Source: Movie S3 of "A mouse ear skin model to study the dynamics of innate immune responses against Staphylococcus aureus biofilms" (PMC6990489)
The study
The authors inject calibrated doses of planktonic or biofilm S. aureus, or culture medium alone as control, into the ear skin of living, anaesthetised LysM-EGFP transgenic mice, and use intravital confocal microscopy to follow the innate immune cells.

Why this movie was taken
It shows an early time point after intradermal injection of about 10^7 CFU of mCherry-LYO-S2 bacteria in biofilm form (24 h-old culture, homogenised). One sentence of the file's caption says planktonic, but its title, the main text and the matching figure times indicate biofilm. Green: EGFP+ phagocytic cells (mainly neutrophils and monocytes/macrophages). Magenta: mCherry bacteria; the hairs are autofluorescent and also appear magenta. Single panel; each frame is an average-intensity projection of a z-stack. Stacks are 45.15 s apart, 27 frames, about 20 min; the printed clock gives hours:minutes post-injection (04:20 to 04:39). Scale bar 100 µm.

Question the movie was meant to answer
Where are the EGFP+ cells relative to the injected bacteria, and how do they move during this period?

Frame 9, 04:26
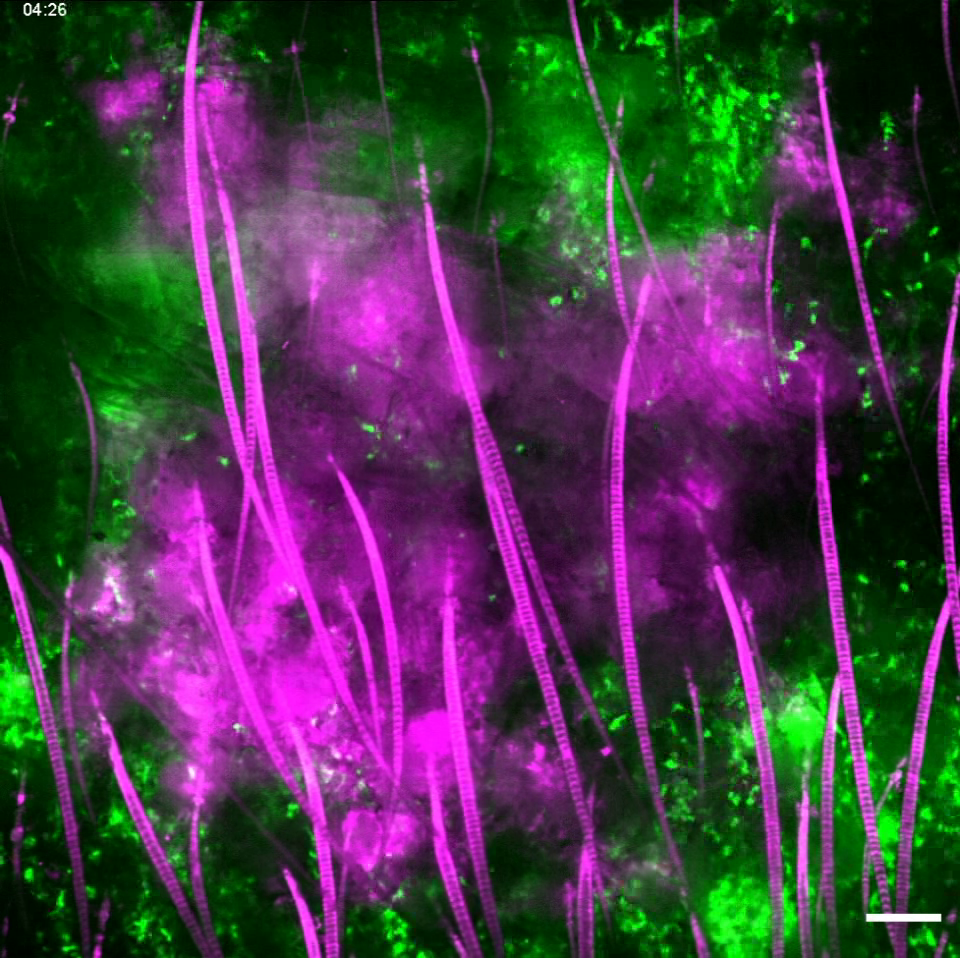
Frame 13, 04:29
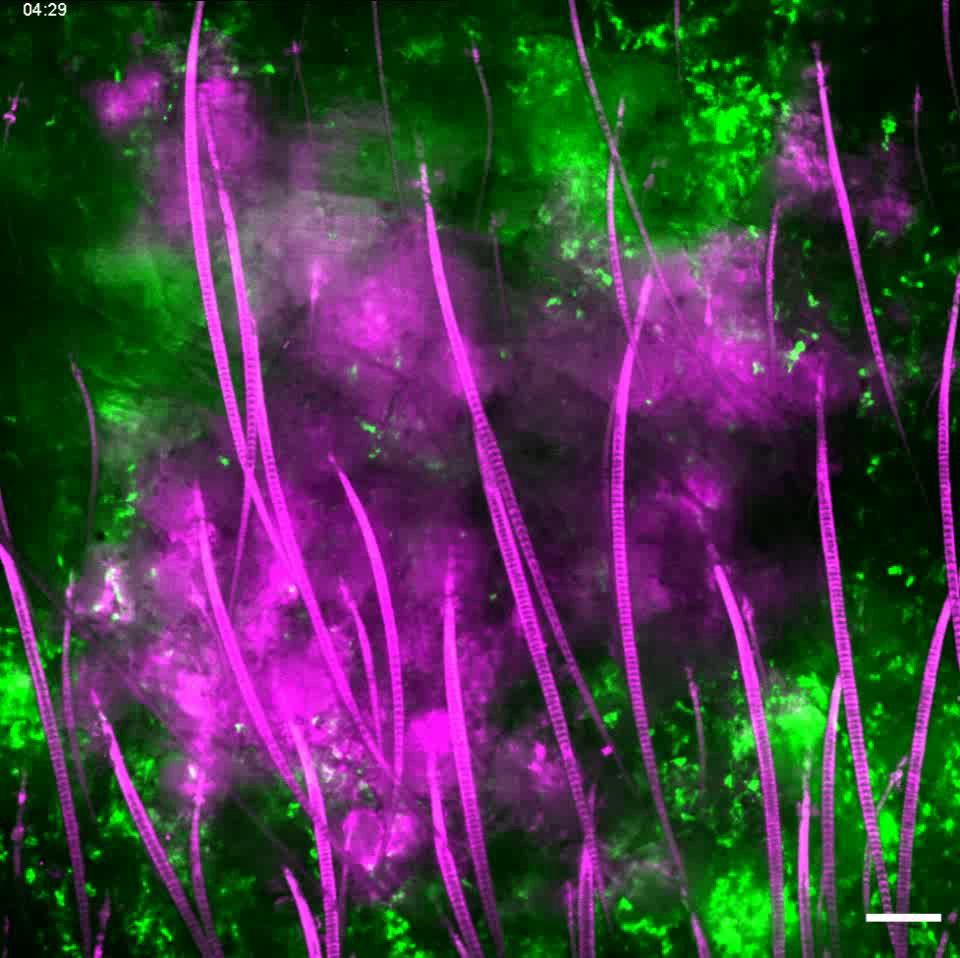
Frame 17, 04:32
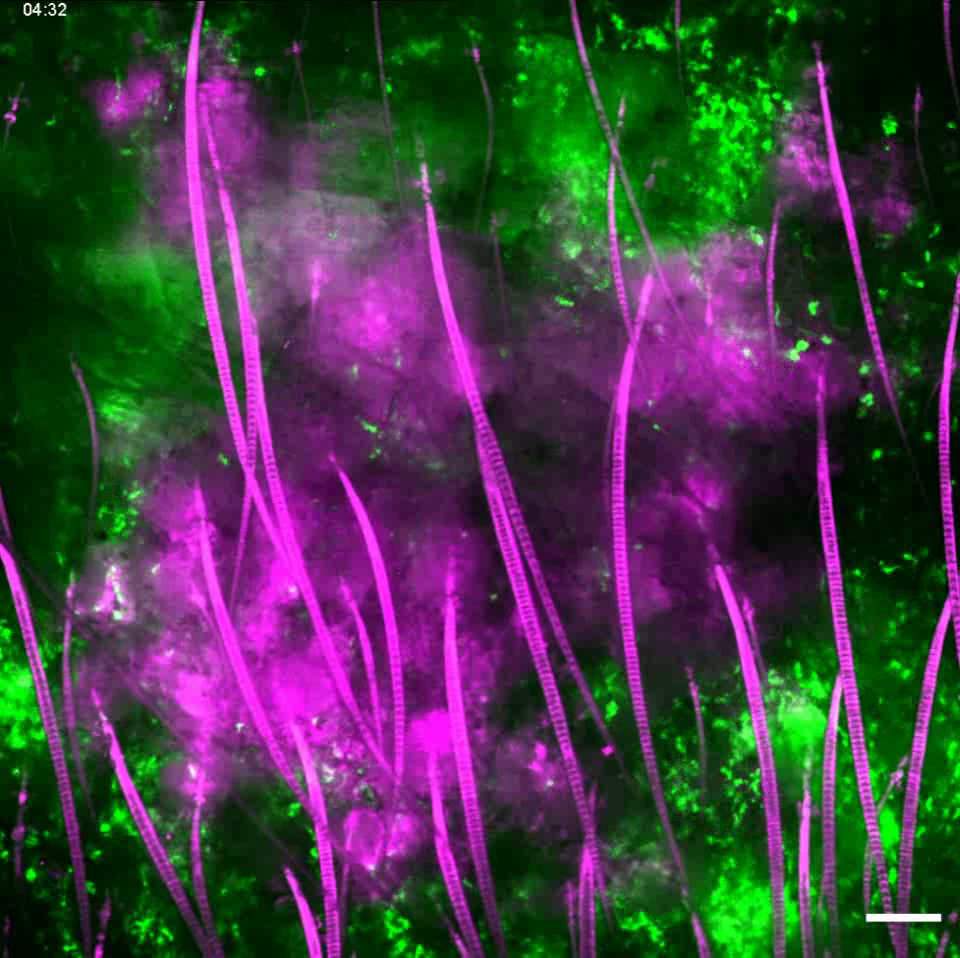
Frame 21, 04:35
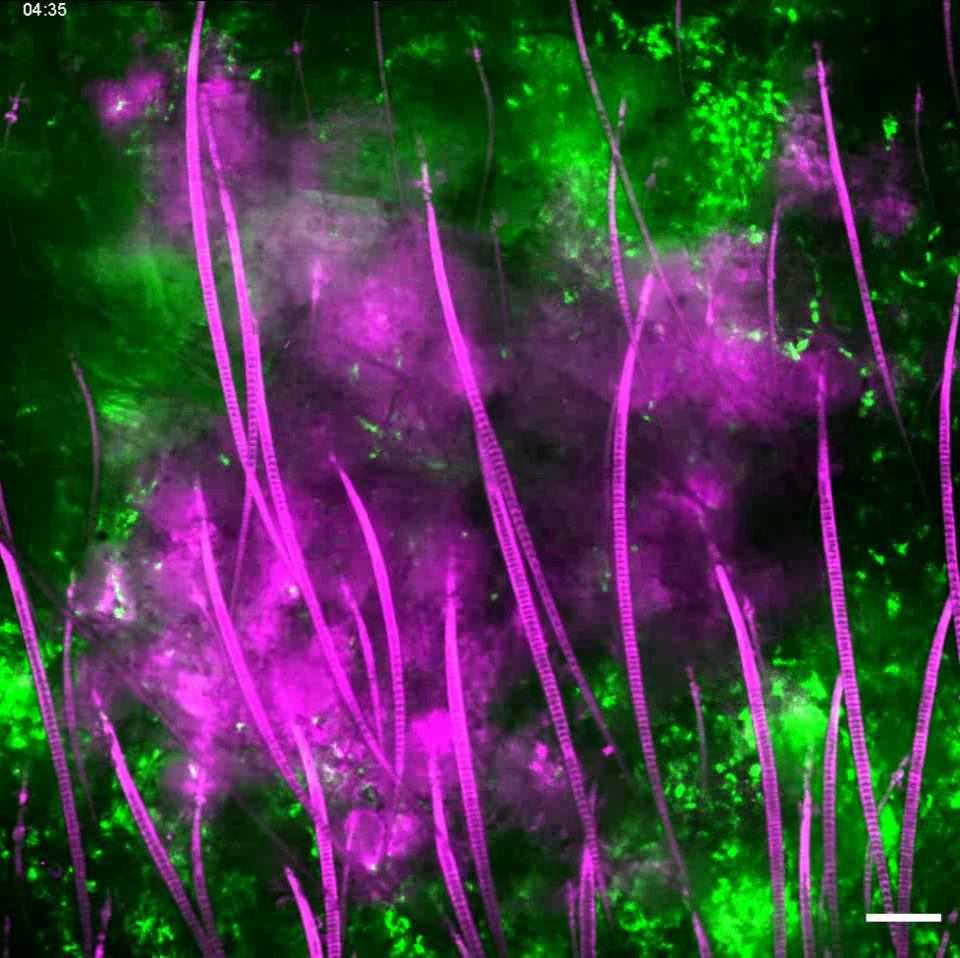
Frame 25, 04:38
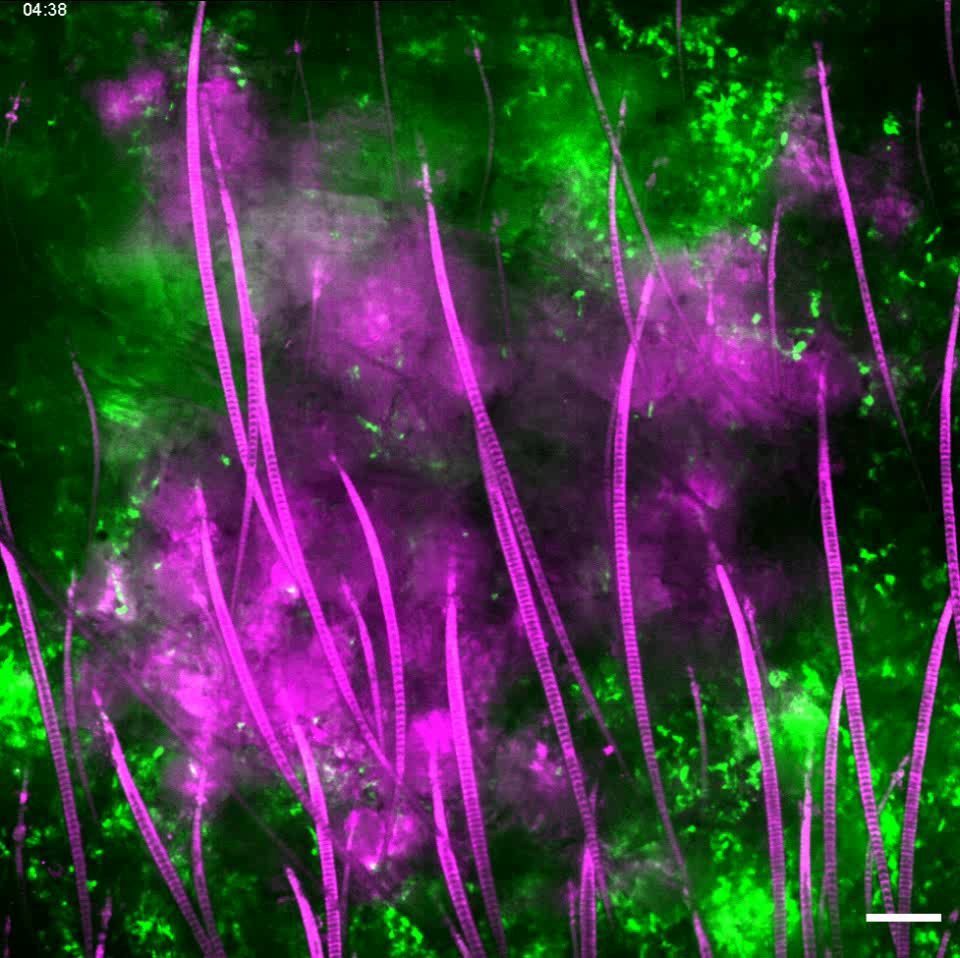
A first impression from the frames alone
A single phagocyte travels about 90 µm over biofilm while most others stay outside. Seen: an EGFP+ body appears near the rim at about 04:25, crosses mCherry-positive tissue at up to about 9 µm/min, turns, stretches into two linked spots, contracts further on and then pauses. The bordering crowd does not follow. Inference: entry may be a minority behaviour, limited by cell state or local gaps in the matrix rather than a uniform barrier. The two-spot phase could be a nucleus squeezing through a pore. Alternatively, the cell crawls in tissue above or below the bacteria, or two cells were linked as one track.

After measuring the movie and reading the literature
One immune cell crosses a biofilm deposit
One green immune cell really does crawl about 95 µm across the image of an injected bacterial biofilm while most cells stay outside it, but the flattened image cannot show that it is inside, it is not the only mover there, and the authors already report that a few cells get in.

The test that matters, depth, cannot be run: each frame averages a z-stack, so a cell within, above or beneath the bacteria looks alike. What follows concerns one track in one biofilm movie.

In mouse ear skin four hours after biofilm-form S. aureus was injected, most green phagocytes sit around the bacterial deposit. The first reader picked out one that does not, and the pixels support this. A body appears close to the right rim at frame 7, is clear from frame 8, moves left and up, bends back to the right near frame 20, stretches into two linked spots at frames 23-24, becomes one body at frame 25 and stops. After drift correction it travels about 95 µm net and about 112 µm of path in 14 minutes, roughly 8 µm/min with brief faster steps. A kymograph shows one continuous streak, and at each two-spot stage the rear dims as the front brightens. Compression and a hair blur frames 8-12, but the motion continues across both compression refreshes.

Several results trim the claim. The cell is not alone: at least three other green bodies move 44-58 µm over the deposit or just inside its rim, although green objects are about three times sparser there than outside. Green signal rises about fourfold along the track, suggesting changing depth or a second cell. There is no convincing red gain beyond bleed-through, though frames 12 and 20-22 lie above its median, and no visible hole in the red, which this projection would probably hide. My automatic tracker kept only a fragment of this cell, so its counts are lower bounds.

The behaviour is ordinary. Tracks as long occur in tissue given medium only, and many occur over planktonic bacteria. EGFP does not mark the nucleus, so the two-spot shape says nothing about a nucleus in a pore. Gaps between aggregates are visible in the inoculum on a filter, but not shown in tissue.

The paper already states that a small number of cells succeeded in infiltrating the biofilm, cites this movie, marks cells inside the deposit in Fig. 3B and Fig. S2C-D, and plots biofilm-contact speeds up to about 12 µm/min. Figs. 1, 2 and S1 add nothing on single cells. The group repeated 'only few cells penetrate' in another strain, and a later study showed that removing a matrix sugar restores neutrophil access.

Verdict: a real track, an untested claim of entry, and a general finding already published. Only the single path is new.

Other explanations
1) The cell crawls in tissue above or below the bacteria (about 0.45; overlaps with the best explanation). For: projection, rising brightness, no clear hole in the red, ordinary speed. Against: nothing in this file excludes contact. 2) Two cells joined as one track (about 0.15). For: two spots at f16, f20 and f23-24, a diffuse green patch already at y about 335, green excess rising fourfold. Against: single-streak kymograph, and at f22-25 the rear zone falls 166, 153, 129, 81 as the front rises 26, 69, 90, 144; similar hand-overs at f16-18 and f19-21. 3) Nucleus squeezing through a matrix pore (about 0.05; untested). For: dumbbell shape for about 2 frames. Against: EGFP is not a nuclear marker, and elongated or two-lobed green bodies are also seen in the planktonic movie. 4) The cell carries eaten bacteria (about 0.1). For: red-over-green gain 0.11-0.14 at f12 and f20-22, above the bleed-through median, and 0.41 at f9. Against: at f13-27 it is -0.05 to 0.14, median about 0.04, within or below bleed-through of green bodies outside the deposit (median 0.078, 10-90% 0.036-0.155); f9 lies beside the hair in compressed frames. 5) Compression or drift artefact (under 0.03): motion far exceeds drift and survives both refreshes.

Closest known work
Nearest: PMC6990489 (source, opened): same event class in this same movie, 'a small number of cells succeeded in infiltrating'; what is left as new is only the description of one path. PMC8435793 (same lab, passages opened): ear skin, strain SH1000; cells arrested at the periphery 'with only few cells capable of penetrating', cells touching biofilm rounder with fewer pseudopods; different strain, no single path in the passages read. PMC7717515 (passages opened): biofilm-coated beads in ear skin; cells stay at the periphery and slow on contact. PMC13556241 (passages opened): intravital foreign-body model; only about 40% of neutrophils enter the wild-type infection core, more without the matrix sugar PNAG, and degrading it restores access; this already makes the kind of test the first reader proposes, with beads and another strain. PMC7593243 (passages opened): implant biofilm; nearby neutrophils faster but meandering; it cites in vitro neutrophil invasion of biofilm, which I did not open.

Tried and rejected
Automatic tracking failed its positive control: it kept only a fragment of the target (f11-16), so counts of movers over the deposit are lower bounds and no ratio between movies is claimed. The longest 'crossing' track (811,313 to 852,362) is on the rim and probably joins cells. A red gain in the cell first looked like ingested bacteria; bleed-through controls and the hair leave no convincing gain, though f12 and f20-22 sit above the median. A red hole as proof of entry was not found, but an average projection would dilute one, so this excludes nothing. Nuclear squeezing: not testable here.

